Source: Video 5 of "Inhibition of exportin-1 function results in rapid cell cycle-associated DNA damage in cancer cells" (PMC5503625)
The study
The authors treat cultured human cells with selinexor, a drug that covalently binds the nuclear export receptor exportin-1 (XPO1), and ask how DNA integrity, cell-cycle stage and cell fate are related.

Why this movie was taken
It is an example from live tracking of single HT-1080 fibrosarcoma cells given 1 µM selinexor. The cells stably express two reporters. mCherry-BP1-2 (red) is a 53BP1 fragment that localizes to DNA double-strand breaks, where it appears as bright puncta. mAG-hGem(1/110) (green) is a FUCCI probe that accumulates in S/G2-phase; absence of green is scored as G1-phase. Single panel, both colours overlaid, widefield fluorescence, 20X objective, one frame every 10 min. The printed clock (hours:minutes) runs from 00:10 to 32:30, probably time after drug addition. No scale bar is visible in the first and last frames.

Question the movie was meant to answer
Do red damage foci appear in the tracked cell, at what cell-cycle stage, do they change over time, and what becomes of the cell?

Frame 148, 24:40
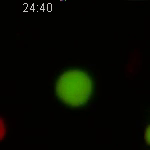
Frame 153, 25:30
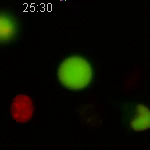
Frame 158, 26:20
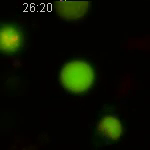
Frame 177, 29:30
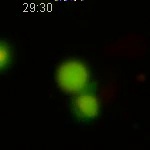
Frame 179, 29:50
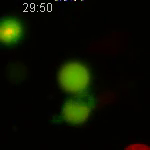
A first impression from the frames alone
About seven hours of rounding, then chromatin segregation rather than death or undivided slippage. Frames: geminin leaves the nucleus at 24:20, the cell stays smooth and round without blebs, becomes oval at 31:10, and shows two separated masses marked by the 53BP1 reporter at 31:30. Known (PMC4585873, cited in the notes): mitosis averages about one hour in untreated HT1080 cells and two in selinexor. A hold this long that still ends in anaphase is unusual, since death or slippage are the common ends. Inference: the spindle checkpoint was satisfied very late or wore down. XPO1 loss at kinetochores or damage carried into mitosis are candidate causes. No chromosomes or spindle are visible during the hold.

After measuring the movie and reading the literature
Drugged cancer cell stays round seven hours, then divides
One cancer cell given the nuclear-export blocker selinexor lost its nuclear boundary and stayed round for about seven hours before splitting in two, against a published average of about two hours with this drug and one hour without it.

What these movies cannot test comes first: there is no untreated HT-1080 film, no chromosome or spindle marker and no checkpoint test. The seven-hour hold is one cell. Its length is seen; its cause is not.

The observation itself holds. Geminin is confined to a nucleus of about 450 px until 24:10. At 24:20 it fills the rounded cell body with no loss of total signal, as expected at nuclear envelope breakdown. The cell stays a smooth sphere without blebs until 30:50, is oval at 31:10, furrowed at 31:20, and at 31:30 has two chromatin masses that become nuclei by 32:30. That is 7 h, within ten minutes. Frames are not repeated and the red total is steady, so splicing or a tracking switch does not explain it.

Relative to red, geminin leaks by about 6% per hour, then falls steeply from about 30:20. Geminin is an APC/C substrate (established knowledge), so I infer that APC/C stayed largely restrained until the last hour. This fits delayed anaphase and not undivided slippage. Whether the checkpoint was satisfied or wore down is open.

Two points go against or limit the reading. The sphere shrinks by about a third, to 1.3 times the earlier nuclear area, although geminin never re-concentrates with a dim rim around it. And no plate is seen; but a cell at furrowing in Video 6 looks equally smooth, so that absence is uninformative.

The only other HT-1080 division filmed from entry, in Video 4, took 3 h 40 min with the same order of events. Thus 2 of 2 exceed the published mean, but both are the authors' chosen examples and both had been damaged. In selinexor-treated RPE1, a different line, 5 of 5 checked mitoses took 30-70 min.

The source paper reports division as the fate and describes this cell as repaired in a protracted S/G2-phase; I found no mitotic duration in the text read, Figures 5 and 7, or the supplement legends. Figure 5C labels as "Division" a round cell nearly two hours before its furrow.

The nearest paper I opened, PMC4585873, already gives 1 h untreated and 2 h in selinexor, and finds no delay of G2 cells entering mitosis. What remains new is one extreme case and its geminin course. Carried-over damage, XPO1 loss at kinetochores, chance and a little light damage all stay possible. The decisive step is to time dispersal to furrow in all tracked cells against untreated cells.

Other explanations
1. Round G2 or prophase cell, or dying cell, for most of the hold: 10%. For: no chromosomes visible, shrinking sphere. Against: whole-cell geminin with no renewed nuclear concentration, no blebs, orderly division.
2. Undivided slippage: under 3%. Against: furrow and two nuclei.
3. Tracking switch or spliced frames: under 2%. Against: continuous position, steady red sum, running clock, no repeats.
Causes (not exclusive, all untested):
4. Damage or unreplicated DNA carried into mitosis: 35% as main cause. For: G1 foci and a long S/G2; Video 4, also slow, still had foci. Against: the paper scores this cell as apparently repaired and sees no obvious association of foci with mitosis; the longer hold belongs to the cell whose foci had faded.
5. XPO1 loss at kinetochores or spindle: 30%. For: CRM1 recruits RanBP2/RanGAP1 there, disturbed by leptomycin B. Against: 5 of 5 selinexor RPE1 mitoses took 30-70 min, another line, mostly early times.
6. Rare outlier unrelated to the drug: 20%. The spread of HT-1080 mitosis times is not given in the text I read.
7. Phototoxicity as a contributor: 20%. Strong light lengthens mitosis from about 20 to about 29 min in PMC10620154; controls grew normally according to Methods.

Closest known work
PMC4585873 (opened), same laboratory, line and drug: mean mitosis 1 h untreated, 2 h in selinexor; 8% of dying cells died in mitosis. Same: mitotic lengthening under selinexor. Differs: average only in the text and table I read; I did not view its figures or movies. Against a drug effect: G2 cells released into selinexor enter mitosis without delay. It also shows >90% death of HT-1080 held in mitosis by a Kinesin-5 inhibitor. What is left as new: one cell held seven hours that still divides, with the geminin time course.
PMC12246119 (opened by keyword): CRM1 recruits RanBP2/RanGAP1 to kinetochores, leptomycin-sensitive; no selinexor, no durations.
PMC10620154 (opened by keyword): light-induced prolongation, minutes.
PMC12713331 (abstract only): breaks can delay anaphase through the spindle checkpoint.
PMC7098889 (abstract only): weakening checkpoint and exit without proper segregation; differs in outcome.

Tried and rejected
Searching for a metaphase plate in stretched crops: none. The control shows it would not be visible even at furrowing, so the test is uninformative.
Automatic RPE1 mitosis detection: mostly debris; only hand-checked strips used. Set aside and not counted: one edge-of-field cell that stayed round longer than an hour, and one late cell round from about 52 h that burst at about 56 h.
Whole-mask intensity at 29:30 and after 31:00: contaminated by a neighbour, replaced by a fixed core.
Daughter asymmetry: one focal plane, reporter not DNA; not claimed.
Searches for selinexor, CRM1-inhibitor or leptomycin mitosis papers gave no single-cell duration report beyond PMC4585873 in titles and openings.

